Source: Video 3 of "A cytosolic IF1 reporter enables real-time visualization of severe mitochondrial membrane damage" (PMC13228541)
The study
The authors wound the epidermis of living adult C. elegans, mainly with a UV laser, and use fluorescent markers to study what happens to mitochondria and to the protein MAI-1, a small worm homolog of the ATP synthase inhibitor IF1.

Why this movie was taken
It is part of the first description of MAI-1 around a wound. The worm carries a single-copy MAI-1::GFP transgene driven by the col-19 promoter (adult epidermis), with no mutation or drug treatment mentioned. Green is MAI-1::GFP, the only channel; no separate organelle marker is shown. Single panel, spinning-disk confocal, single plane according to the methods. Worms are immobilised with levamisole and wounded about 24 h after the L4 stage. The printed clock, read as min:s, runs from -00:05 (before wounding) to 59:55. The frame count and clock suggest about 5 s per frame, although the caption says 5 frames per second; some frames may be repeated. Scale bar 10 µm.

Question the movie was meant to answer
Does the distribution of MAI-1::GFP in the epidermis change after a laser wound and, if so, when, where and for how long?

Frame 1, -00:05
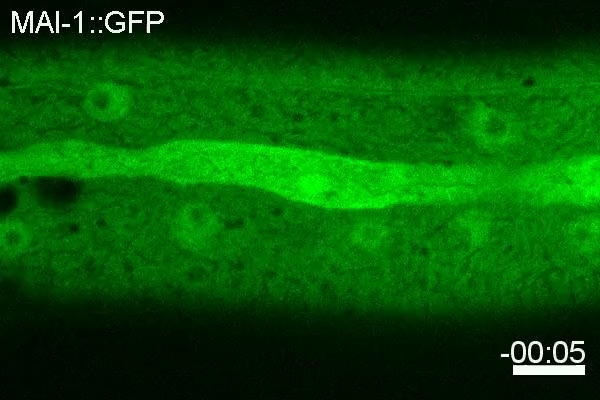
The tissue is the adult worm's skin, a thin epithelium that secretes the cuticle and seals the body. Most of it is the hyp7 syncytium, one giant cell with many nuclei in shared cytoplasm, so a puncture threatens the whole compartment, but material from elsewhere in it can reach the damage. The sharply bounded, brighter strip along the flank is probably the seam, a separate fused epidermal cell; its stronger signal could reflect higher expression or greater thickness.

Before wounding, MAI-1::GFP fills the epidermal cytoplasm, with no bright threads or puncta. Brighter discs with dark centres in hyp7 are probably nuclei with nucleoli excluding the fusion. This matches earlier work, in which GFP::MAI-1 lay in cytoplasm and nuclei, not mitochondria [PMC5568743]. Fine dark threads and small gaps cross hyp7; they are probably mitochondria and vesicles that exclude the protein, since a companion recording from this study shows such dark threads matching TOMM-20-marked mitochondria.

In other systems, IF1 binds the F1 part of ATP synthase inside mitochondria and blocks ATP hydrolysis when the membrane potential collapses. A diffuse homolog is therefore either not targeted there or held in reserve. In other work on this epidermis, wounding triggers calcium influx, local mitochondrial changes and actin-based closure. The laser will test whether damage also relocates MAI-1; for now, the skin shows no visible wound.

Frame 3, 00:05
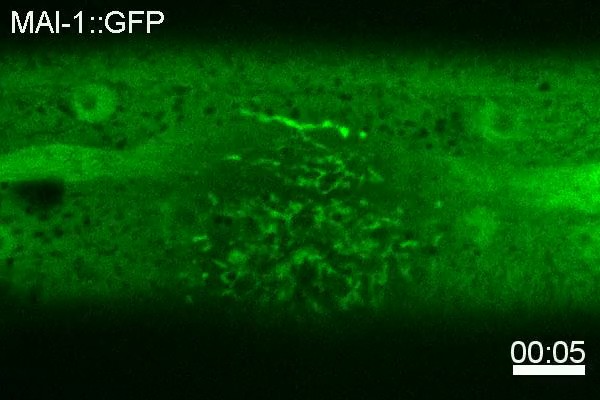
The wounded epidermis has pulled MAI-1 out of its diffuse pool and onto discrete structures within at most 10 s, far too fast for new synthesis, so existing protein must be binding something nearby. MAI-1::GFP now marks short threads, branched pieces and small rings across a zone roughly 30-35 µm wide, while the haze between them dims and more distant hyp7 stays diffuse. The shapes fit mitochondria: this channel cannot prove it, but in a companion recording the wound-induced MAI-1 threads coincide with TOMM-20. Probably depolarisation, calcium influx or acidification exposes binding sites; whether MAI-1 enters mitochondria or coats their surface is unknown.

The response reaches beyond that zone in another form. In hyp7 around it, fine dark threads give way to round dark spots just under a micron across, probably mitochondria that fragment and round up while still excluding MAI-1. In other work, wounding fragments mitochondria within about 50 µm [PMC7044169]. Rounding therefore spreads farther than MAI-1 capture.

The seam's bright middle stretch has faded, and hyp7 nuclei on both flanks have jumped outward by about 1-2 µm, so the tissue recoils or swells. Capture of MAI-1, leakage, bleaching or a focus change could all contribute to the fading.

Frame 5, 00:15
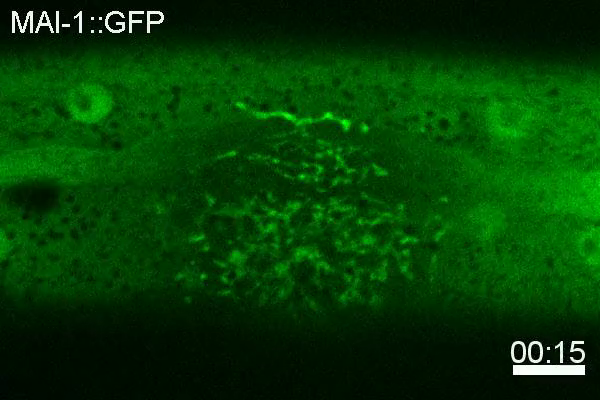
The wounded epidermis is holding MAI-1 on the structures it reached in the first seconds, and recruitment is still creeping outward. The same threads and branched pieces persist, those at the flanks stand out more clearly, and faint ones appear at the margin, so the labelled zone now spans about 40 µm. Nuclei on either side have shifted apart by a further 0.7-0.8 µm each, so tissue movement explains part of this widening. Hyp7 farther out keeps a diffuse pool and still has no labelled structures, so the limit is set by how far the trigger has spread, not by the supply of MAI-1.

The diffuse pool falls by about a quarter beside the zone but only by about a tenth far away, and the seam fades at both ends of the view. A loss that is steepest next to the labelled structures fits MAI-1 diffusing toward binding sites or leaking through the puncture better than uniform bleaching, though a small focus change, with one hyp7 nucleus becoming sharper, also contributes.

Around the zone, more of the dark mitochondrial shadows become round spots, still without MAI-1. The persisting label argues against a contact lasting only seconds.

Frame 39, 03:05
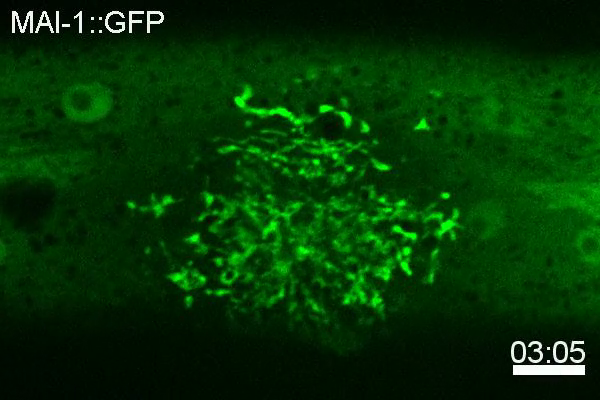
The wounded epidermis keeps loading MAI-1 onto the same structures, so this is sustained accumulation. Threads and rings hold their shapes for nearly three minutes while their brightness above the haze roughly doubles, as expected if binding sites retain protein arriving by diffusion. Outlying clusters light up on both flanks and the zone reaches its full width of roughly 45 µm by about 00:35; after that, brightening dominates. Outlying pieces appearing later suggest that each organelle responds once a spreading signal, perhaps depolarisation or calcium, passes a threshold.

The diffuse pool in hyp7 dims by 40-50%, even far away, whereas the seam at one end of the view loses only about 20%. Uniform bleaching would not do this, so capture from the shared syncytium probably contributes, with leakage and focus as alternatives. Long parallel threads along the probable seam, unlike the branched hyp7 network, suggest both compartments respond.

A round compartment excluding MAI-1 enlarges beside the longest thread, from barely visible to about 2 µm across, and the thread bows around it: probably a swelling vacuole. Faint signal also bulges beyond the lower tissue edge, perhaps herniated cytoplasm or a tissue shift.

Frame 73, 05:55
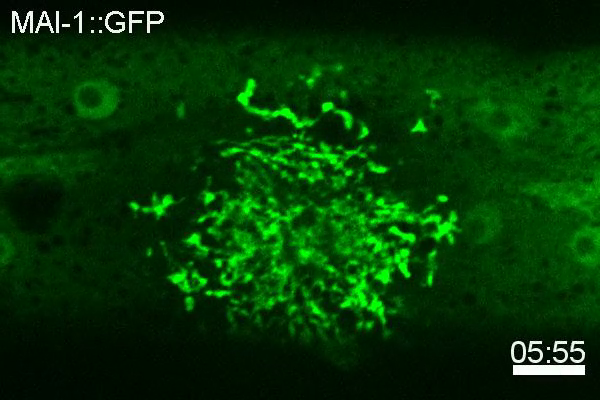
The wounded epidermis has largely fixed which organelles respond and is still loading MAI-1 onto them. The zone keeps its roughly 45 µm width while its threads and clusters brighten steadily, the marginal ones by about 30-70%, with no sign of release almost six minutes after injury. The surrounding pool dims by a further 10-15% beside the zone, but the bright seam end by only about 5%, so local capture still fits better than bleaching alone. A few late pieces strengthen on the far side of the long thread, which could mean delayed recruitment, but a hyp7 nucleus nearby also sharpens, so a focus change may contribute.

Loading is now uneven: clusters at the margin become crisp and intense, while the centre gains less and its threads blur into haze. Central organelles may be swollen, ruptured or already near saturation, or the wound bed may be leaving the focal plane.

Nuclei on both flanks move toward the wound by about 0.6-1.2 µm, reversing their earlier separation. Actin-driven contraction could cause this, as could relaxation or worm movement. The round compartment excluding MAI-1 keeps growing, from about 2 to 3 µm across, so the swelling beside the longest thread is not yet over.

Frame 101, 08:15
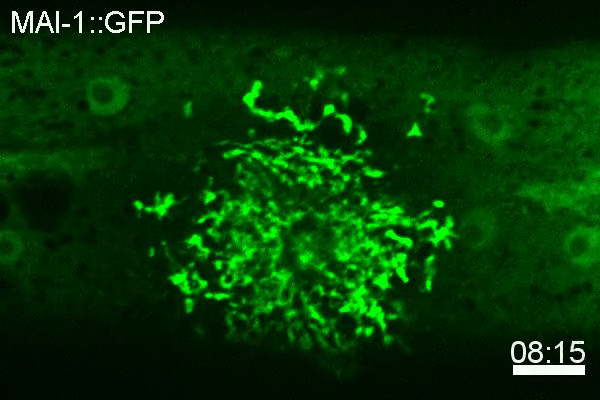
The wounded epidermis keeps loading MAI-1, but more slowly. The same threads and clusters persist with no convincing new recruits, while tracked marginal structures gain roughly another 10-15%; only a few isolated pieces, such as the small triangular one, have levelled off. Capture is therefore slowing toward a balance in some organelles before others, as filled sites or a depleted local pool would predict. None lets go eight minutes after injury, so whatever exposed the binding sites has not reversed, or binding is very stable.

At the centre, a patch poor in MAI-1 gradually becomes clearer around a persistent bright spot, while the threads farther out stay crisp. Organelles there may be lost or pushed aside as the wound bed reorganises, though a small focus change could look similar.

Hyp7 nuclei keep converging steadily, the upper pair by about 1.2-1.4 µm each but the lower pair and marginal clusters by only 0.4-0.9 µm. Contraction at the wound should pull its margin most, so this pattern better fits slight body bending or muscle shortening; my earlier suggestion of actin-driven closure is weakened, though not excluded.

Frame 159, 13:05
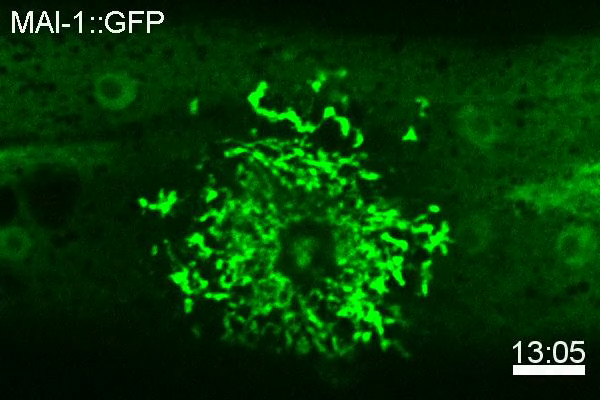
The wounded epidermis is now separating its centre from the responding zone. The patch poor in MAI-1 noted earlier has become a nearly complete ring about 8 µm across, around an island of blurred signal that dims. Most clearing happens by about 11:35, then slows. Bordering threads barely move outward while the haze beside them disappears, so local loss of labelled material fits better than bulk displacement. In other work on this epidermis, actin reaches a laser wound within 2-4 min and forms a ring after about 5 min [PMC7043892]; here such a meshwork could be excluding organelles, but it is unlabelled. The island may be damaged organelles or a plug of debris. Local sinking of the wound bed remains possible, although crisp surrounding threads argue against a general focus loss.

Outside the ring, those threads keep their MAI-1 at 13 minutes and several still brighten, by up to about 20%, so slow capture continues alongside stable retention. The diffuse pool beside the zone is near its lowest, about a third of its starting level, while the bright seam end barely changes, so a depleted halo surrounds the labelled organelles. Hyp7 nuclei converge another 1-1.5 µm while marginal clusters move only about 0.5 µm, again favouring broad tissue shortening over closure.

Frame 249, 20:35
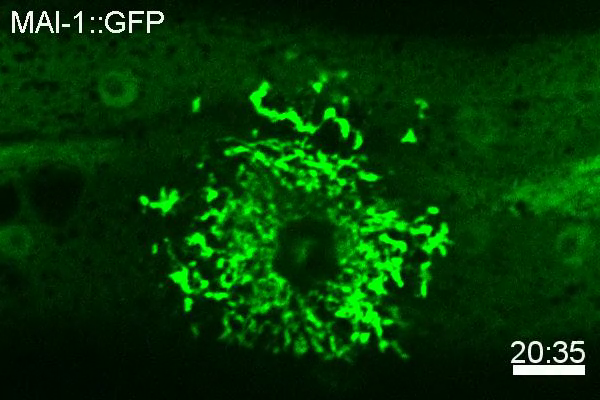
The wounded epidermis is still clearing MAI-1 from its centre, now slowly, while the organelles around it stay almost fixed in place. The central island gradually dims and shrinks to a faint streak, and the ring around it merges into a nearly empty patch about 9 µm across, roughly 1 µm wider than before. The patch has gained no sharp threads, so the island's material is probably being degraded, dispersed or lost through the puncture; sinking of the wound bed could add to the dimming. An actin-rich repair zone excluding organelles remains possible, but the patch's border need not be the membrane wound edge.

Outside it, individual threads, rings and clusters keep their shapes and their MAI-1 past 20 minutes, and those not yet saturating the display gain roughly another 5-10%. Loading thus continues at the margin while the centre loses label, which argues that the central loss is local rather than a general bleaching. The depleted halo beside the zone stays at its low level, as expected if slow capture and resupply are roughly balanced. Hyp7 nuclei now move only about 0.5 µm or less, so the broad shortening has nearly stopped while central clearing continues: the two are probably separate processes.

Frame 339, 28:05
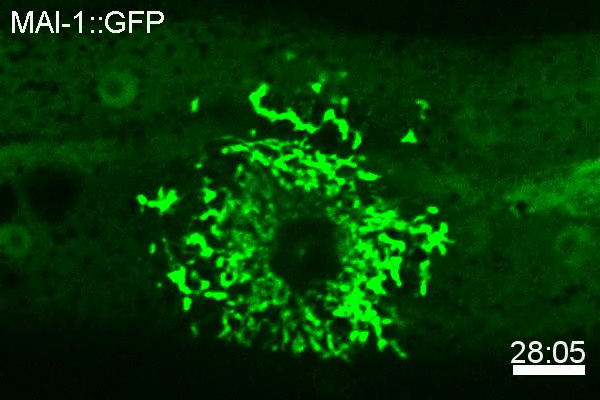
The wounded epidermis has settled into slow change, with MAI-1 still held on the surrounding organelles almost half an hour after injury. Individual threads, rings and marginal clusters remain recognisable, with no obvious fusion, fragmentation or new recruitment, so the responding organelles are probably rather immobile and the binding long-lived. Dimmer threads still brighten slightly, so uptake has not fully stopped; saturated display could hide slow release or exchange in the brightest ones.

The centre finishes most of its clearing: the remaining streak gradually fades to a barely visible spot, as expected if the last labelled debris is degraded or dispersed, though bleaching may contribute. The MAI-1-poor patch widens from about 9 to 10 µm, and organelles do not refill it. A persistent barrier or repair meshwork could keep them out; membrane closure itself remains unseen.

The diffuse pool beside the zone stops falling and on one flank begins to rise, perhaps because supply through the syncytium now exceeds capture. Hyp7 nuclei barely move, so the earlier tissue shortening has stopped. Diffuse MAI-1 in the probable seam remains much weaker on one side of the wound than the other, which uniform bleaching alone would not explain; uneven loss or a slight focal tilt is likely.

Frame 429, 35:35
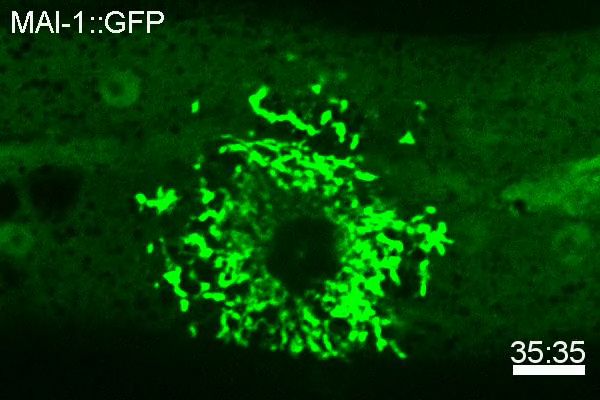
The wounded epidermis keeps MAI-1 on the surrounding organelles past 35 minutes, and the diffuse pool depleted around them now begins to refill. MAI-1 haze in hyp7 beside the zone rises by roughly 15-25%, while it hardly changes farther out and does not rise in the bright seam end, so a general brightening of the image is unlikely. The labelled organelles are not fading, so release from them is an unlikely main source; diffusion through the syncytium or new synthesis, with weaker capture, fits better, though a focus change could contribute because small round dark spots in hyp7, probably rounded mitochondria still excluding MAI-1, also become slightly crisper.

The arch at the end of the long thread thins at one junction between about 30 and 34 minutes, leaving a narrow gap beside a piece that was already separate. If this is a mitochondrion, it may be constricting or dividing late; alternatively, the bridge has tipped out of the focal plane.

The MAI-1-poor centre widens slightly, to about 11 µm, and its residual spot is almost gone. The whole labelled zone drifts by only 0.2-0.3 µm in one direction, without spreading. Haze among the inner threads also thins, probably through continued loss of damaged material.

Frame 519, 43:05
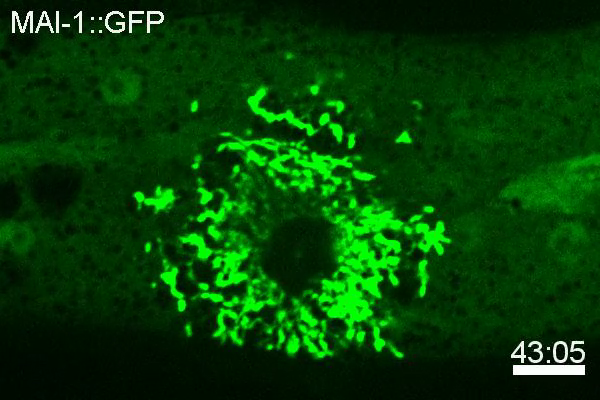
The wounded epidermis keeps MAI-1 on its threads, rings and marginal clusters past 43 minutes, so whatever retains the protein has outlasted any brief injury signal, such as an early calcium pulse. Isolated clusters hold a nearly constant level, while dimmer, crowded threads still brighten slowly. Display saturation hides exchange or modest release. A few faint pieces beyond the probable seam dim slightly, but local release, bleaching and focus cannot be separated there.

The pool of diffuse MAI-1 beside the zone goes on refilling, by another 5-15%, so the early depletion was a passing deficit rather than a permanent loss. In the former arch, the bridge between its two parts partly regains its signal. Refusion is possible, but a bridge moving back into focus is at least as likely, and it weakens the case for a completed division.

The MAI-1-poor centre stays about 10-11 µm wide, so its recent widening has largely stalled. Its weak residual spot remains, and no organelles move in, consistent with a lasting barrier or with organelles anchored around it. The patch and its neighbouring threads drift together by roughly 0.3-1 µm while lower hyp7 nuclei on opposite flanks converge by about 0.5 µm. This uneven tissue movement gives no clear sign of wound closure.

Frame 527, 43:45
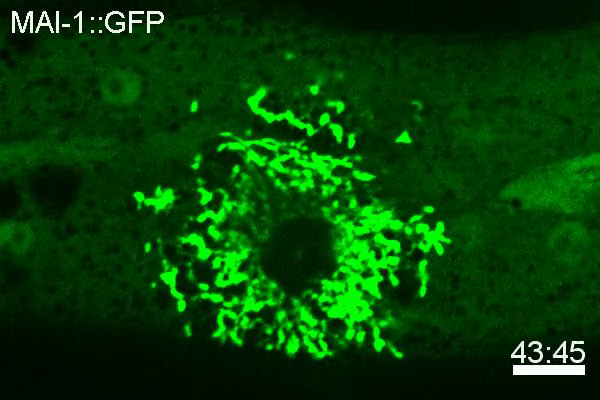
The wounded epidermis does not visibly change over these 40 seconds: MAI-1 stays on the same threads, rings and marginal clusters, and the diffuse pool in hyp7 and the probable seam holds its level. The star-shaped cluster and the short rod beneath it at the zone's edge keep their outlines, and the two parts of the former arch stay side by side, joined by a faint bridge. The MAI-1-poor centre remains about 10 µm wide, with its faint residual spot.

This short interval mainly tests fast behaviour. The labelled organelles show no transport, fission or fusion over tens of seconds, so they are probably anchored or inactive, though levamisole also quiets the tissue. The steady pool shows that capture and supply are either both slow or in balance; constant brightness cannot separate stable binding from continuous exchange, which would need photobleaching recovery. The slow changes of earlier intervals, such as the refilling pool and tissue drift, are too gradual to detect here.

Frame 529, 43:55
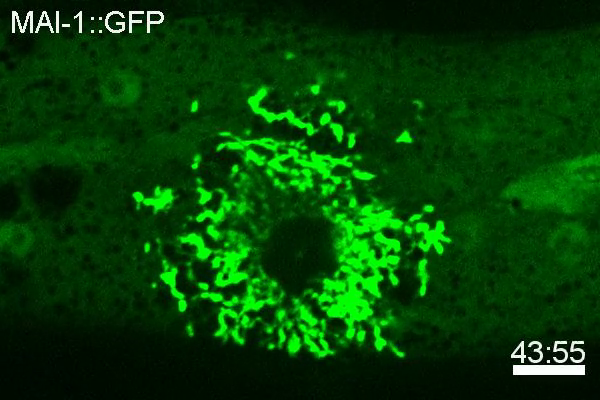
The wounded epidermis shows no visible change over these 10 seconds. MAI-1 stays on the same threads, rings and marginal clusters, and the central patch keeps its roughly 10 µm width and faint residual spot, with no labelled organelle entering it. Slight differences in the texture of the probable seam and the sharpness of nearby hyp7 nuclei are no larger than frame-to-frame flicker or a tiny focus shift.

The useful comparison is with the first 10 seconds after injury, when the same tissue moved MAI-1 from its diffuse pool onto organelles. An equal interval now brings no new recruitment, although diffuse MAI-1 remains in hyp7 around the zone. The acute trigger has therefore probably ended or is confined to organelles that have already responded, while the labelled ones retain the protein. Exchange between bound and free MAI-1 could still continue unseen.

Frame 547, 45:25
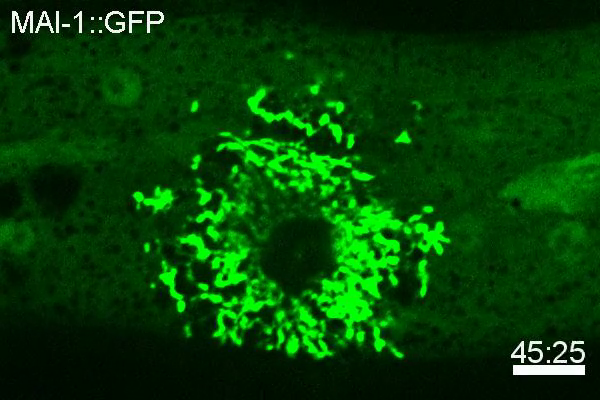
The wounded epidermis is still in its holding state over these 90 seconds: MAI-1 stays on the same threads, rings and marginal clusters, with no convincing recruitment, release, fission or fusion. The MAI-1-poor centre remains about 10 µm wide with its faint spot, and no labelled organelle enters it. The weak curved strand at its border also persists, so this remnant of the blurred inner material is being lost over many minutes, if at all, rather than cleared abruptly.

On one flank, the bright end of the probable seam and a nearby hyp7 nucleus shift toward the wound by roughly 0.5 µm or less, while the star-shaped cluster between them and the wound hardly moves. Contraction at the wound should carry that cluster too, so slight body movement or focal tilt is more likely. The organelles' fixed arrangement again suggests they are anchored, though levamisole limits what this quiet tissue can reveal.

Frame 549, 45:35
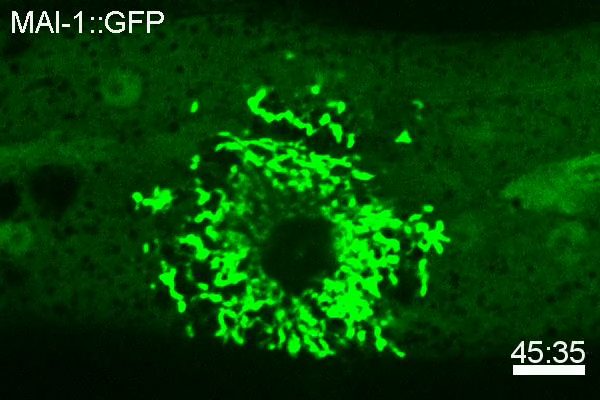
The wounded epidermis shows no visible biological change over these 10 seconds. MAI-1 stays on the same threads, rings and clusters, and even the weakest labelled material, the curved strand and fine specks bordering the cleared centre, persists. The MAI-1-poor centre keeps its roughly 10 µm width and faint residual spot, and no labelled organelle crosses its edge. Hyp7 nuclei and the end of the probable seam shift by only about 0.2-0.3 µm, within the tissue's normal jitter, so they give no evidence of wound contraction.

The persistence of the faint inner material adds a little: it is not flickering or drifting freely as loose debris in fluid cytoplasm probably would, so it may be held in a gel-like or cytoskeletal matrix around the wound. That is a guess without an actin marker, and 10 seconds cannot reveal slow loss or exchange of MAI-1.

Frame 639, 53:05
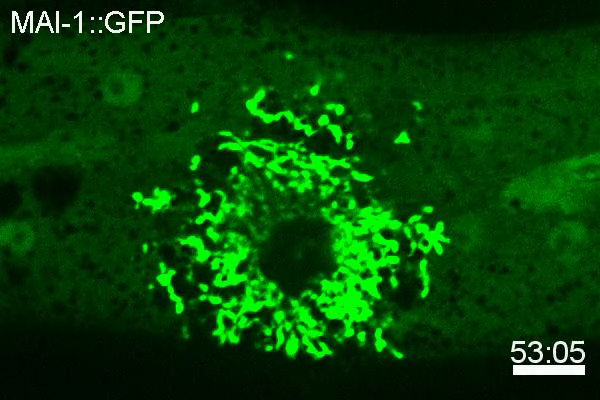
The wounded epidermis stays in its holding state: nearly all MAI-1-positive threads, rings and clusters remain in place past 53 minutes, with no convincing recruitment. Isolated marginal clusters are level or down by a few percent, while crowded threads nearer the centre still thicken slightly, so uptake and loss are close to balance. Saturated display still hides modest release or exchange. The diffuse pool around the zone rises a little further, so MAI-1 is no longer depleted next to the labelled organelles relative to hyp7 farther away.

The small outer piece beyond the former arch becomes waisted, with two lobes joined by a neck. This could be slow constriction of a single organelle, but the lobes do not separate and a slight tilt would look similar.

The cleared centre stays about 10 µm wide without refilling with organelles; any narrowing is within what brighter bordering threads would produce. The faint strands beside it persist, so this remnant is probably stably held.

One weak piece at the zone's lower margin dims gradually. It could be releasing MAI-1, but it lies near the tissue edge, where a small tilt would do the same. The wound zone drifts by only about 0.1 µm, without inward contraction.

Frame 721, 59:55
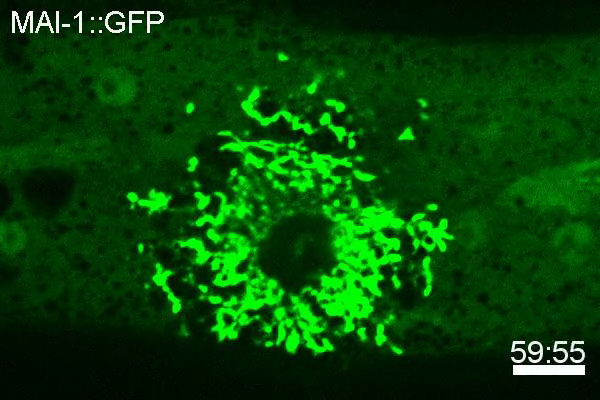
The wounded epidermis ends the hour still holding MAI-1 on the organelles around the injury, with no clear release or recruitment. The tracked marginal clusters and the pool beside them change by only about 4% or less, so loading has finally come close to balance. The movie's question therefore has a clear answer: MAI-1 relocates within 10 seconds, spreads across a zone about 45 µm wide within about half a minute, accumulates fast for several minutes and slowly for much of the hour, and stays there. Recovery lies beyond the recording. Neither mitochondrial identity nor a protective role is tested in this channel, and saturated display could hide slow release.

The cleared centre remains about 10 µm wide, without refilling by organelles. Its faint residual signal grows clearer and curved, more than the surrounding patch brightens. It may be debris, or an autofluorescent scar, which other work reports at laser wounds here [PMC7043892], though a small focus change would suffice.

Hyp7 nuclei on opposite flanks gradually separate by roughly 0.6-1.3 µm each and marginal clusters by 0.4-0.6 µm, while the lower threads shift slightly inward. Lengthening with slight narrowing suggests relaxation of the body, partly reversing its earlier shortening, rather than reopening of the wound.

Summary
The adult epidermis, mostly the shared cytoplasm of hyp7 with the probable seam beside it, holds MAI-1 as a diffuse pool before injury (-00:05). By 00:05 the wounded tissue has moved existing MAI-1 onto threads, rings and branched structures, probably mitochondria: in a companion recording from this study they coincide with TOMM-20. Around this zone, dark mitochondrial shadows round up within seconds but still exclude MAI-1. Recruitment spreads from about 30-35 to 45 µm by roughly 00:35. Loading is fast for about six to eight minutes, then continues slowly for much of the hour, while the pool beside the zone falls to about a third to two-fifths of its starting level and partly refills from about 25-30 minutes.

The centre loses its label: a ring clears by about 11:35, its island fades by 28:05, and a MAI-1-poor patch about 10-11 µm wide remains. Outside it, organelles keep their positions and MAI-1 through 59:55; one thread's bridge thins near 31-34 minutes and later partly returns. A local signal such as depolarisation or calcium influx probably exposes binding sites that then retain MAI-1. Broad tissue shortening and later relaxation look separate from repair; closure is not visible.

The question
Yes. MAI-1::GFP changes from diffuse to concentrated on discrete structures around the wound. The frames at -00:05 and 00:05 place the onset within 10 seconds; 03:05 and 05:55 show accumulation across about 45 µm, including hyp7 and probably the seam. Frames at 28:05, 43:55 and 59:55 show retention for at least an hour, with further slow brightening after 08:15 and central loss mainly between about 08:15 and 28:05. The movie answers when and where around the wound clearly, but how long only partly, because recovery lies beyond the recording. This channel alone does not test organelle identity or MAI-1's function, display saturation limits quantification, and this is one animal without an unwounded control.

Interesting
1. The MAI-1 zone ends sharply although mitochondria beyond it also appear to round up (00:05-00:15, 05:55). Rounding alone may not recruit MAI-1; lasting loss of membrane potential may be needed, as companion recordings suggest. Fairly sure of the pattern, unsure of the cause. Image MAI-1 with matrix and membrane-potential reporters, varying laser dose.

2. The centre clears minutes after recruitment and stays empty of organelles (13:05-59:55). A repair meshwork may exclude organelles, or damaged ones may be degraded. Confident of the clearing, unsure of the mechanism; sinking of the tissue is possible. Take z-stacks with actin, membrane and mitochondrial markers, then disrupt actin or autophagy.

3. The diffuse pool beside the zone is depleted and later partly refills while labelled organelles keep their MAI-1 (13:05-53:05). Capture may slow while diffusion or synthesis resupplies the cytoplasm. Moderately sure, because the bright seam end does not rise in parallel, but focus could contribute. Use photobleaching recovery or photoconverted MAI-1.

4. Long threads lie along the probable seam as well as in hyp7 (05:55, 28:05). The trigger may act across a cell boundary, or the laser may have injured both compartments. Moderate confidence: in a companion recording the bright strip lacks the hyp7-driven TOMM-20 yet gains MAI-1 threads. Add a junction marker, express MAI-1 in each tissue separately, and wound hyp7 at increasing distances from the seam.

